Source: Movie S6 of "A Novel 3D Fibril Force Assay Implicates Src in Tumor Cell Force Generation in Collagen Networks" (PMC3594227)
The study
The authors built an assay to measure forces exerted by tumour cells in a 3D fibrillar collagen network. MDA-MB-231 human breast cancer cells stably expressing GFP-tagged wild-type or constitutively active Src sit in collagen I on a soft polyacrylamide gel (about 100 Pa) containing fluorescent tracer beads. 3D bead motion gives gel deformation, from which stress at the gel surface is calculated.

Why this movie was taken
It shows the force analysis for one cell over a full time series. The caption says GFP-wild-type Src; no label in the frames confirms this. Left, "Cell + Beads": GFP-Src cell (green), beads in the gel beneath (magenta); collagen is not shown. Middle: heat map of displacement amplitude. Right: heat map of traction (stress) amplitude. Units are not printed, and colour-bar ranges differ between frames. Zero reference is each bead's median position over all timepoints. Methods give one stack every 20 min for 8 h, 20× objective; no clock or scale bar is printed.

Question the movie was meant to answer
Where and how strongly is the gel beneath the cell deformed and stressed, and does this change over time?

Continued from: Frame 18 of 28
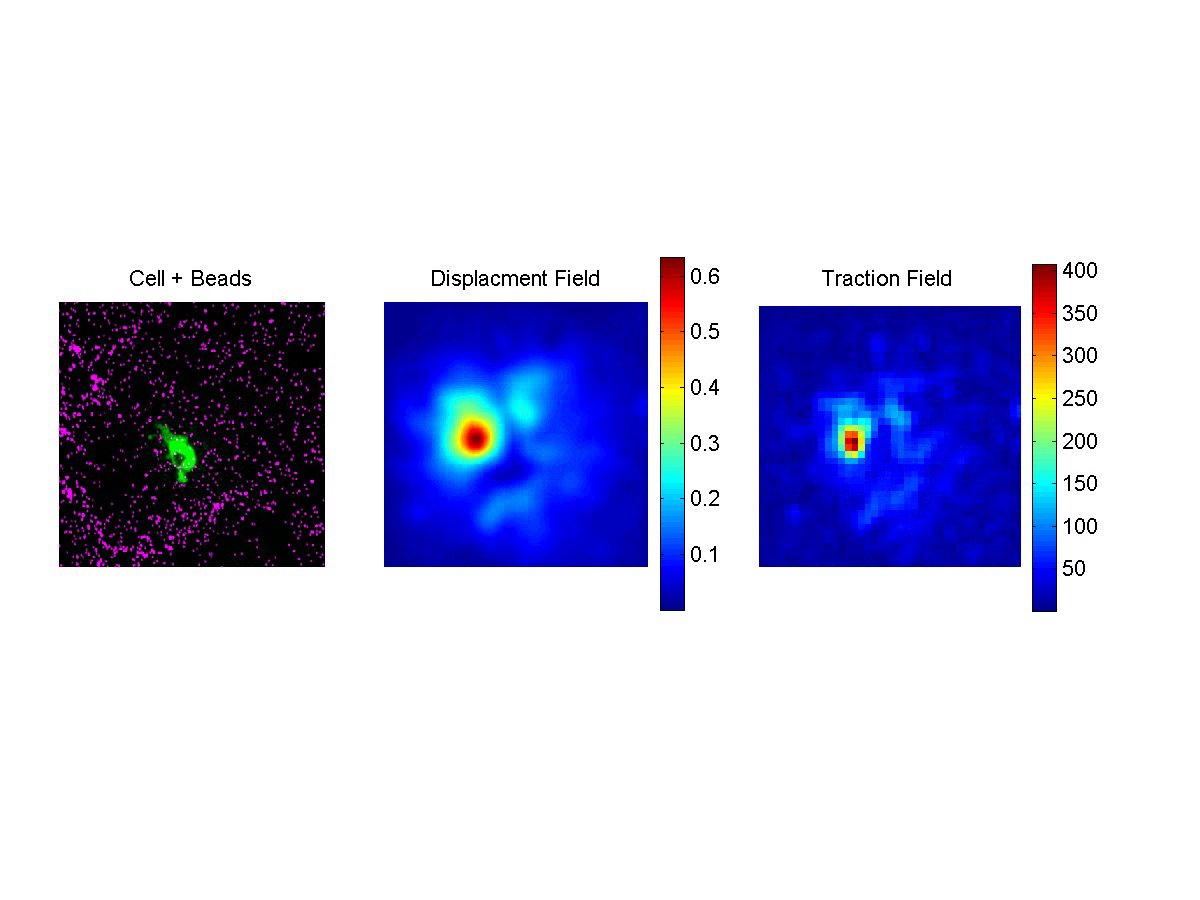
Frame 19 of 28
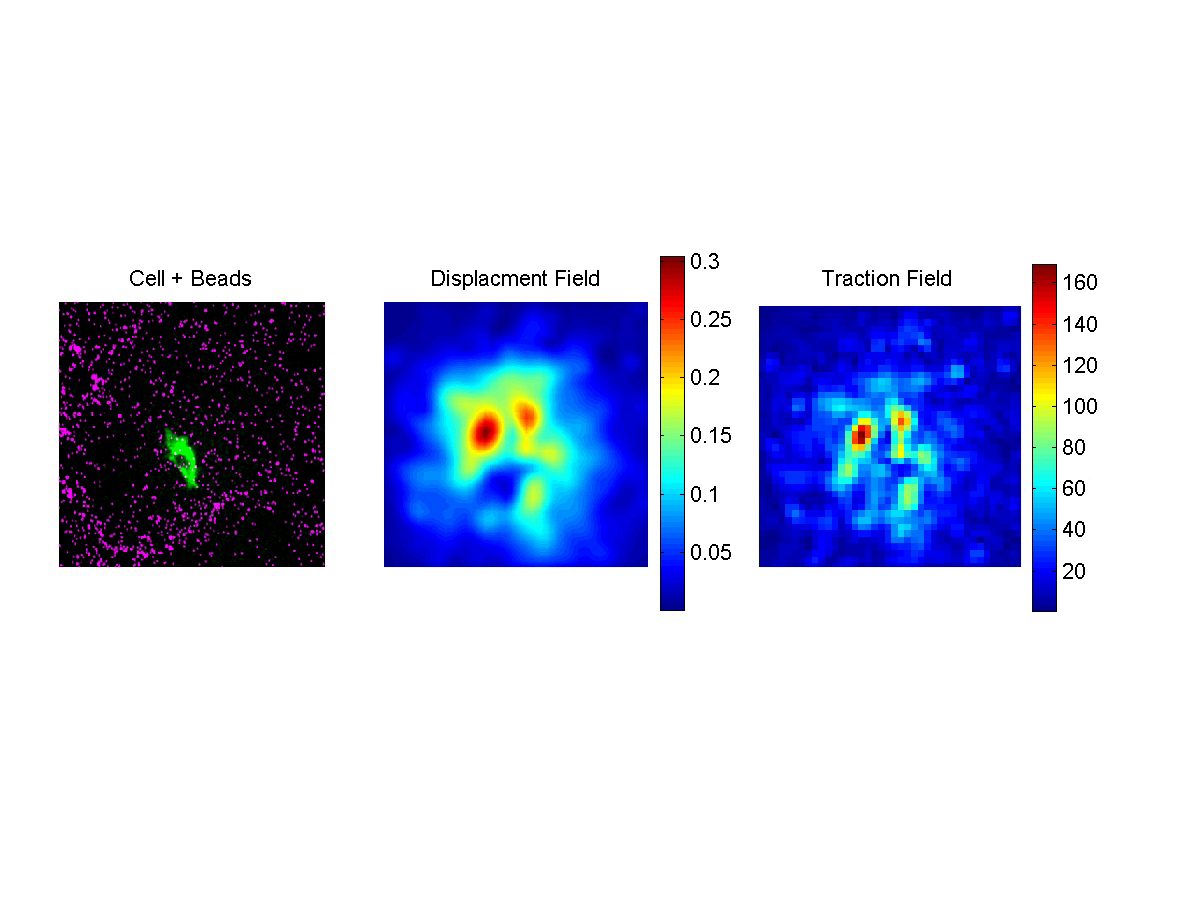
The cell lets go of most of the grip it had just rebuilt at the front, and this time the load is lost rather than moved. As the front process shortens and the body tapers into a pointed rear, displacement beside the front halves, from about 0.63 to 0.3, and peak stress falls from just over 400 to about 170, with the focus barely shifting.

The other foci mostly stand out because the front has unloaded: gel off the front's opposite flank stays near 0.24 and 130. Behind the cell, the weak load gathers beside the pointed rear tip without strengthening much (roughly 0.17 and 90). These are unlikely to be grips that simply held while the front slipped. In the companion recording their beads are not displaced toward the cell, and about three-quarters of beads around the cell sit slightly outward of their median.

The front adhesions have therefore probably slipped or disengaged while the cell as a whole pulled less than usual, a milder version of the earlier quiet state. The clear loss is local, but the new pointed rear does not take up the load.

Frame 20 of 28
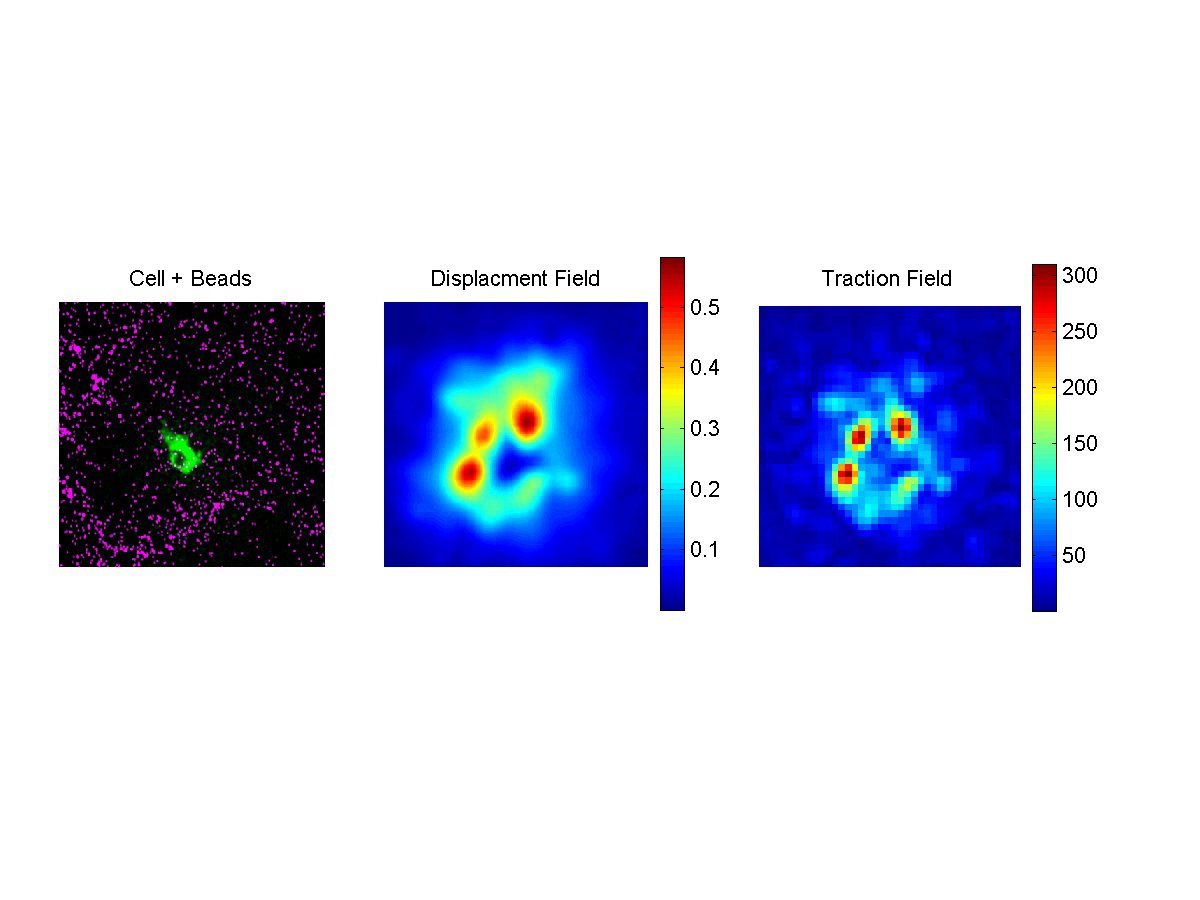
The cell withdraws its pointed rear into a rounder body, keeping a short, ragged front process, and the gel becomes more heavily loaded on several sides at once. Beside the front, displacement rises from about 0.3 to 0.43 and stress from 170 to 300. Across the front, the weaker focus more than doubles to about 0.57 and 300. A third focus (about 0.55 and 290) appears off the near flank, where only a weak stress tail of about 90 lay before. Even behind the body, stress rises from roughly 90 to 170 in an arc, while gel beneath the body stays quiet.

Simultaneous gains with no matching loss fit a cell-wide rise in actomyosin contraction, pulling through several collagen attachments as the cell shortens, rather than load passing between grips. A broad release with outward recoil could raise amplitude just as well, but beads at the flank and rear foci move toward the cell in the companion recording, so the gel is being pulled inward from several sides.

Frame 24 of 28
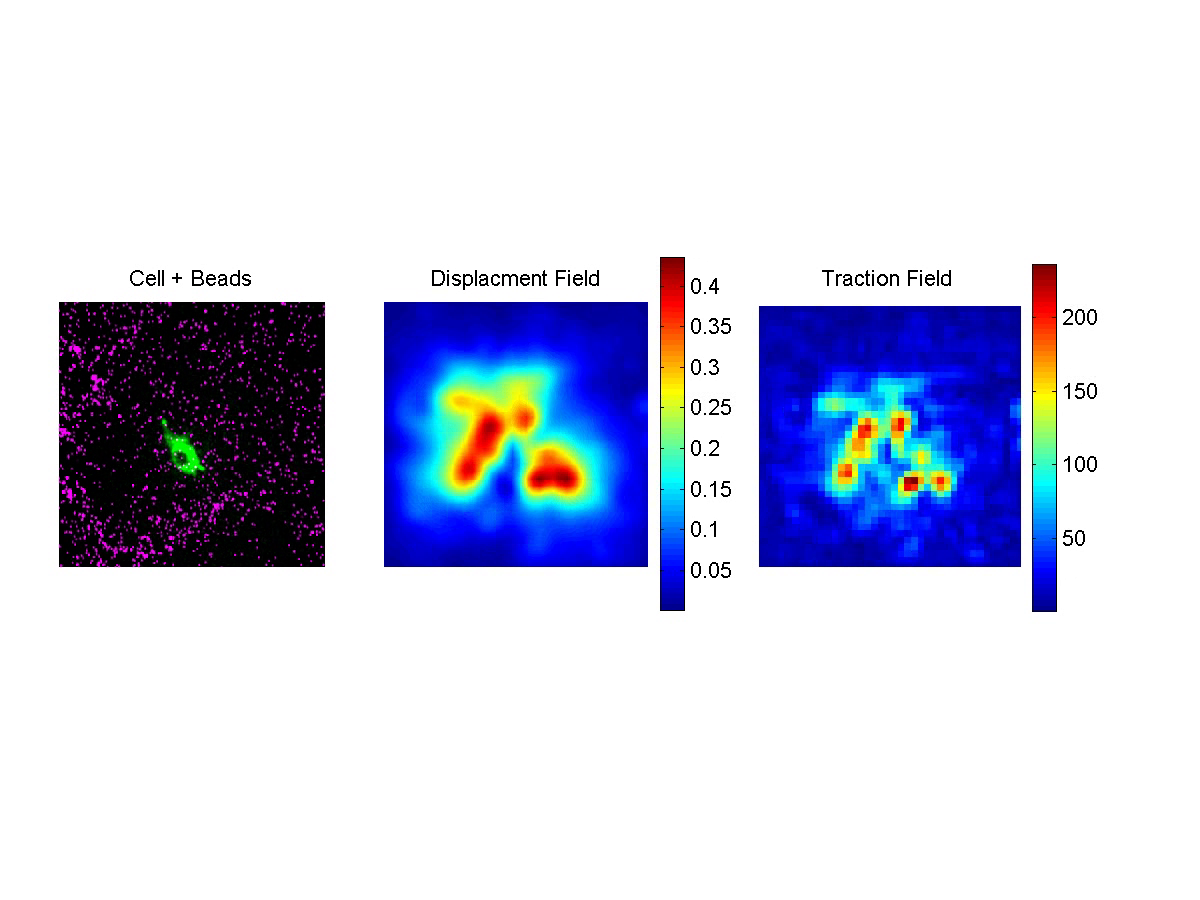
The cell stretches into a spindle with a thin front process and a knobbed rear one, and switches its load between shared and concentrated grips before loading both ends of the body. As it lengthens, the three-sided loading of the last note subsides, so any cell-wide rise in contraction was brief. One grip near the front process then dominates (about 0.66 in displacement, 400 in stress), with a weaker focus behind (about 0.4 and 200) whose beads shift toward the cell in the companion recording: a short-lived long-axis dipole. The front grip falls to roughly 0.45 and 265 as the near-flank site reloads.

Finally, the rear process shortens to a spike on the far flank and two weak spots beyond it strengthen in place from about 0.2 to 0.43, while peak stress stays below 240. Beads there also move inward, so actomyosin tension is probably shared again, now with a substantial rear grip.

The near-flank and rear foci return at nearly the same places, suggesting that lasting collagen links to the gel are repeatedly loaded and released. Sparse beads could also make such sites seem to recur.

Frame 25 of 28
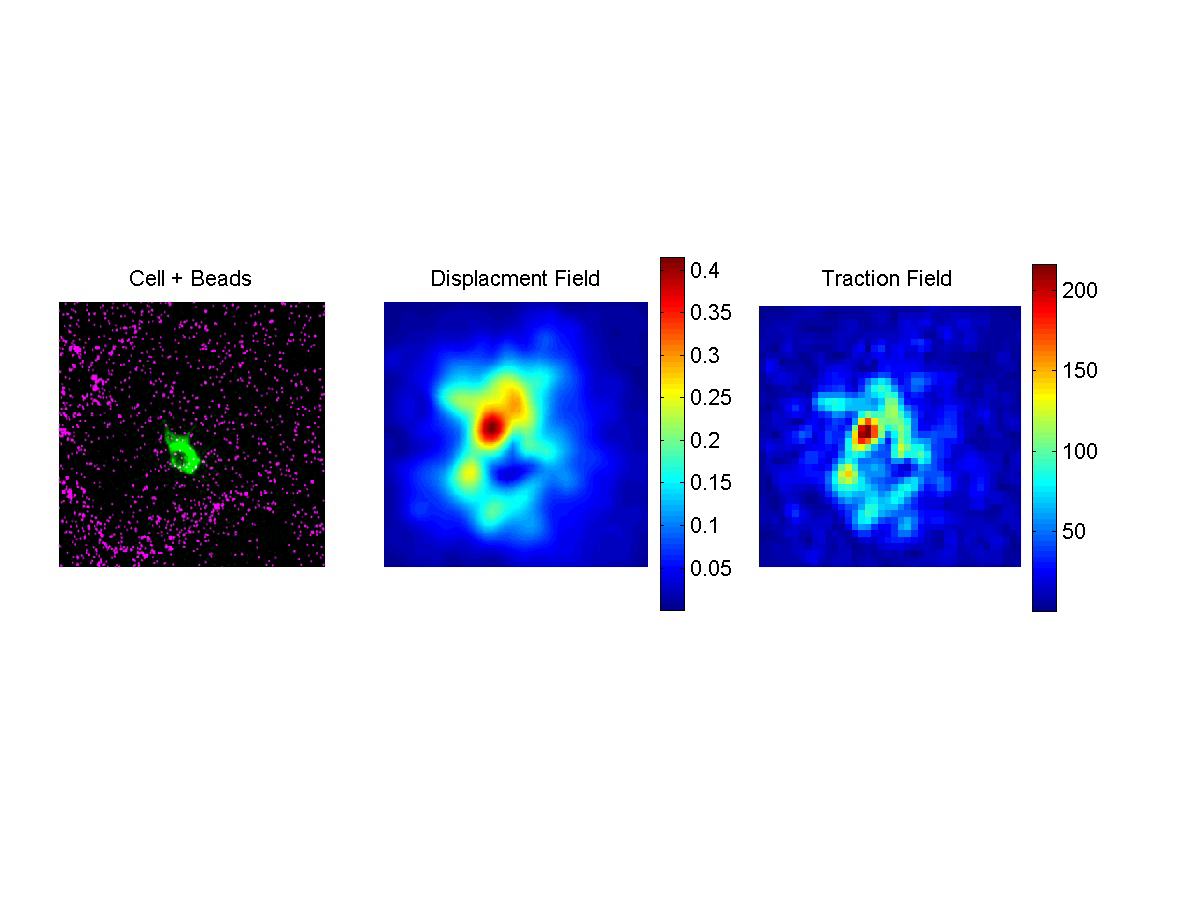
The cell shortens into a rounder body with a broad, ragged front and loses most of the rear load it had just built, while its front grip holds. Beyond the rear end, displacement drops from about 0.43 to 0.15 and the two strong stress foci vanish. The near-flank site also eases, from about 0.4 to 0.25. Beside the front, displacement (about 0.4) and stress (just over 200) barely change, although the thin process has shrunk to a faint remnant.

The rear attachments have therefore probably let go without passing their load forward; a cell-wide fall in contraction should have weakened the front too. Beads at the rear site have gone from inward to slightly outward of their median in the companion recording, as release predicts. The body does not clearly advance, so this is not evidently rear release driving migration. Gel off the flank toward the rear rises modestly to about 0.19, completing a weak ring around quiet gel at the body, so other attachments may supply the counterforce.

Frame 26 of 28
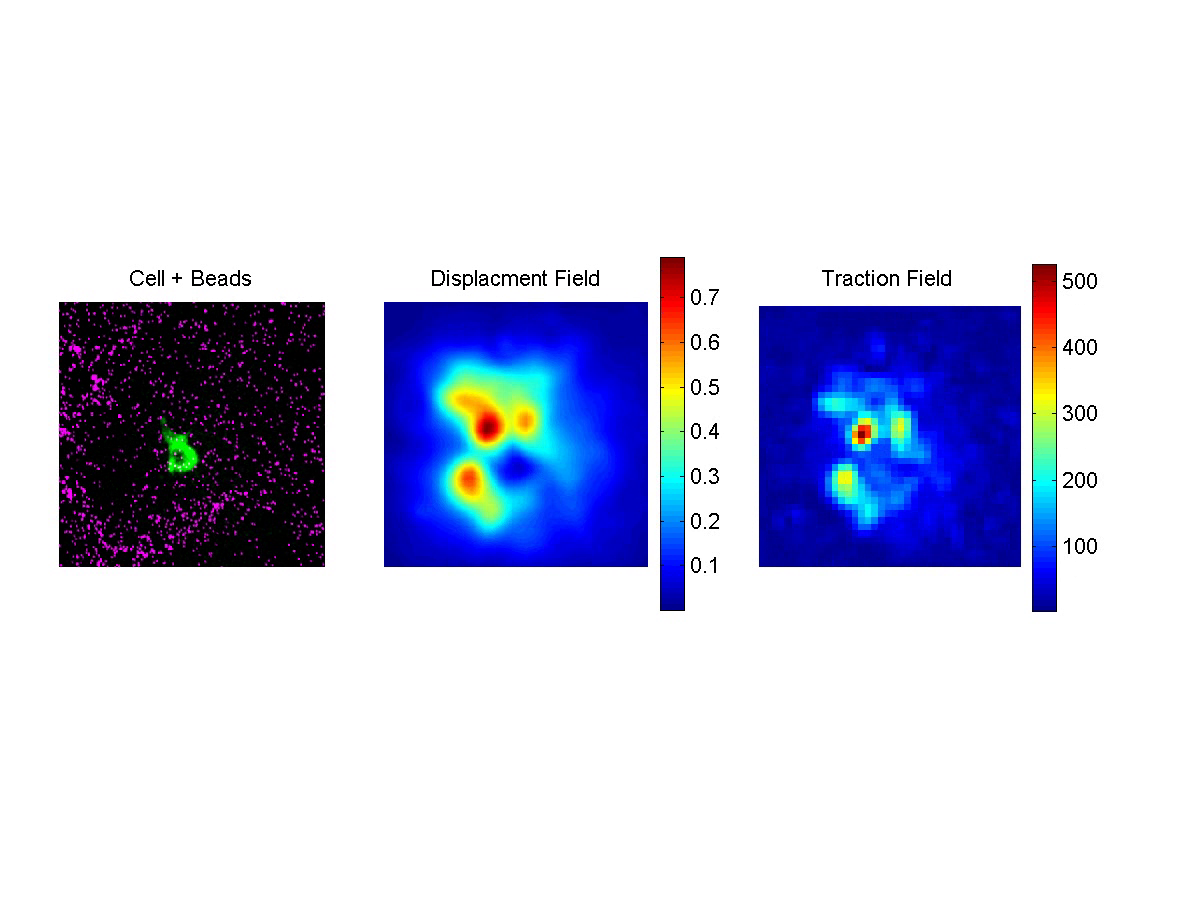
The cell loads the gel harder on nearly every side at once, mostly through grips it already had. Beside the front, displacement nearly doubles from about 0.41 to 0.79, and peak stress rises from 215 to about 525, matching the highest seen so far. The near-flank site climbs from about 0.25 to 0.62 in displacement, and the focus across the front from roughly 0.3 to 0.57, each with around 300 in stress. Toward the rear, stress on the flank about doubles to 200, while gel at the body stays quiet. Averaged over the whole map, stress rises by about 80%, to the highest level so far.

Such broad strengthening in place, as the body rounds and the front narrows to a short, thin process, fits a surge of actomyosin contraction through existing collagen links better than load passing between adhesions. Nearly 90% of beads around the cell move toward it in the companion recording, so this is pulling, not a release with recoil. It resembles the earlier three-sided rise, but this ring of foci was already present, which supports recurrent loading of lasting links.

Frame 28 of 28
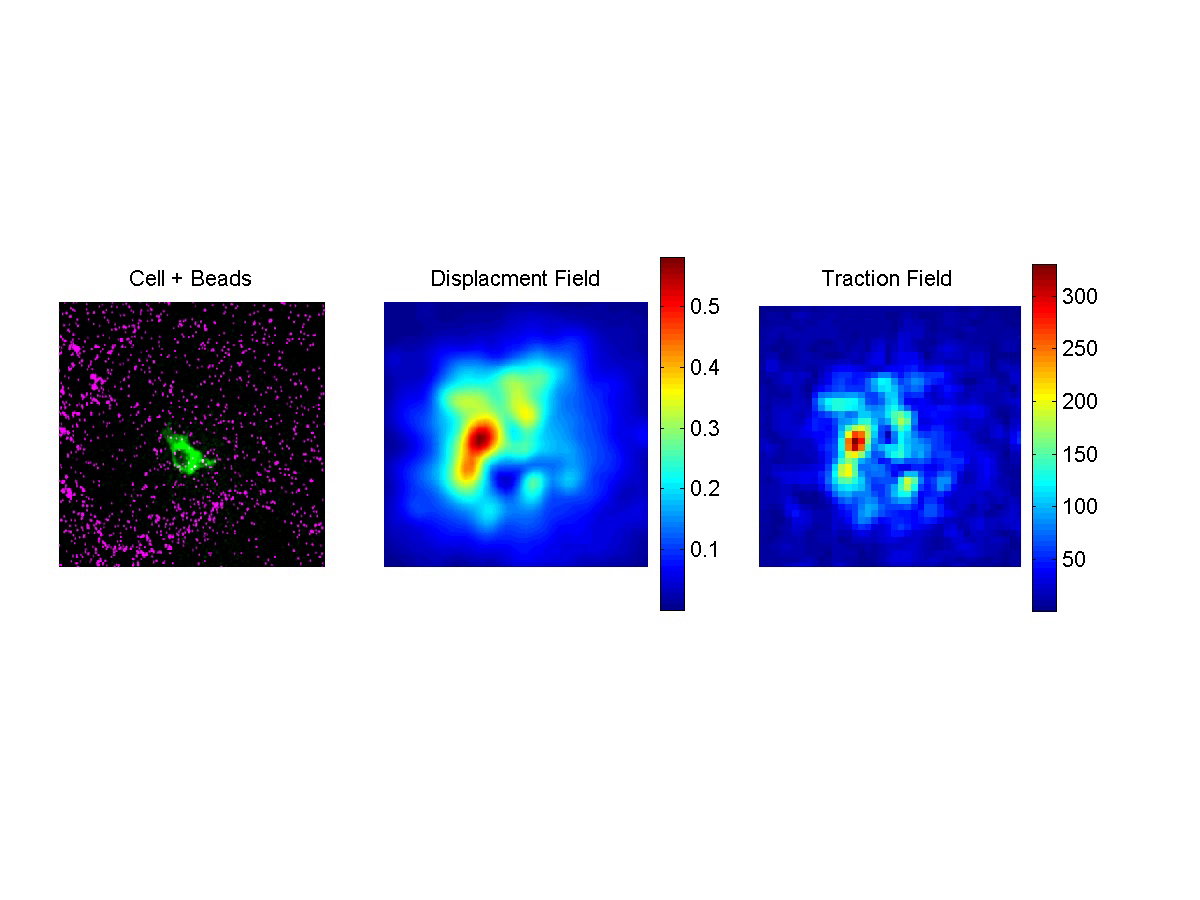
The cell quickly loses its broad surge of load, and tension passes first to its flank and rear, then partly back to the front. Beside the front, displacement first falls from about 0.79 to 0.4 and stress from 525 to near 210. The near-flank site then dominates (about 0.5 and 295), beyond a new short process on that flank, and a focus near 210 appears toward the rear, close to a second new process. The front grip then recovers to about 0.58 and 330, slightly nearer the flank, while the near-flank process withdraws and its site eases to roughly 0.45 and 210.

Fading contraction alone should not load the rear as the front unloads, so front adhesions probably slipped and others took up tension before the front re-engaged. Beads at the flank and rear foci are displaced toward the cell in the companion recording, so these are pulls and not recoil.

The cell ends angular and multipolar, with load around a quiet zone at the body. The return to familiar sites supports intermittent pulling on lasting collagen links, with no steady force pattern reached.

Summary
The MDA-MB-231 cell probably pulls with actomyosin through integrin adhesions and collagen fibres, which would relay the load to the soft gel. At 20 min per frame, frames 1–28 span about 9 h, longer than the stated 8 h, so times are approximate.

The cell changed shape repeatedly but barely moved. Early on (frames 1–5, first 1.3 h), it extended and withdrew a long protrusion, and load shifted between the tip and sites nearer the body. A short-process grip dominated at frame 6 (1.7 h). By frame 10 (3 h), the gel was quiet almost everywhere, then a tight front grip formed (frame 12, 3.7 h).

Later load alternated between focused and shared patterns, with a second low at frame 19 (6 h), broad rises at frames 20 and 26 (6.3 and 8.3 h), and a multipolar end state. A companion recording of the same cell (Movie S4) supplies bead direction: beads move toward the cell at the strong foci of frames 1–5, 20 and 26, and sit outward around most of the cell at frames 10 and 19. Slipping and regripping, with contraction surges and lulls, would explain this; adhesions and myosin were not imaged.

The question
The movie answers partly. Deformation and stress concentrate beside or beyond the cell's front and flanks, with weaker foci toward the rear and a quiet zone at or just behind the body (frames 1, 6, 12, 19, 28). Both clearly change over time. Peak displacement ranges from about 0.24 (frame 10) to 0.95 (frame 3), and peak stress from about 135 (frame 10) to 525 (frame 26), without a steady trend. Mean stress over the map varies about 2.5-fold, lowest at frame 10 and highest at frame 26.

Strength is only relative: units are missing, and the zero is each bead's median position, so sustained pulling can look absent. The maps do not show direction. Distances from the cell are approximate, because bead motion suggests the maps cover a somewhat wider field than the cell picture. One cell cannot reveal what Src contributes.

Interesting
Load returns to nearly the same front, flank and rear sites despite shape changes (frames 19–28). Lasting collagen links may be repeatedly loaded. The recurrence is clear; the cause is only moderately supported, because uneven bead sampling could contribute. Image collagen and adhesions together, then cut a fibre by laser.

Processes and load are only loosely coupled, and height may be one reason. In the companion side view the long front processes slope down to the gel, whereas several rear ones climb away from it (frames 8, 12, 23) and load it little. That cannot be the whole story: a process lost most of its load while still extended at frame 6, and a strong site persisted with only faint specks beside it at frame 7. I am fairly sure of the mismatch and moderately of the height effect. Track process height against local stress in many cells, with a membrane marker, paxillin and collagen.

The quiet zone stays almost fixed, often just off the body's rear (frames 12, 19, 28). Opposing pulls may cancel there, or the gel may lack collagen links. Confidence is low, since steady pull and sparse beads could also explain it. Add denser beads, map vectors and take a force-free reference after actin disruption or cell lysis.

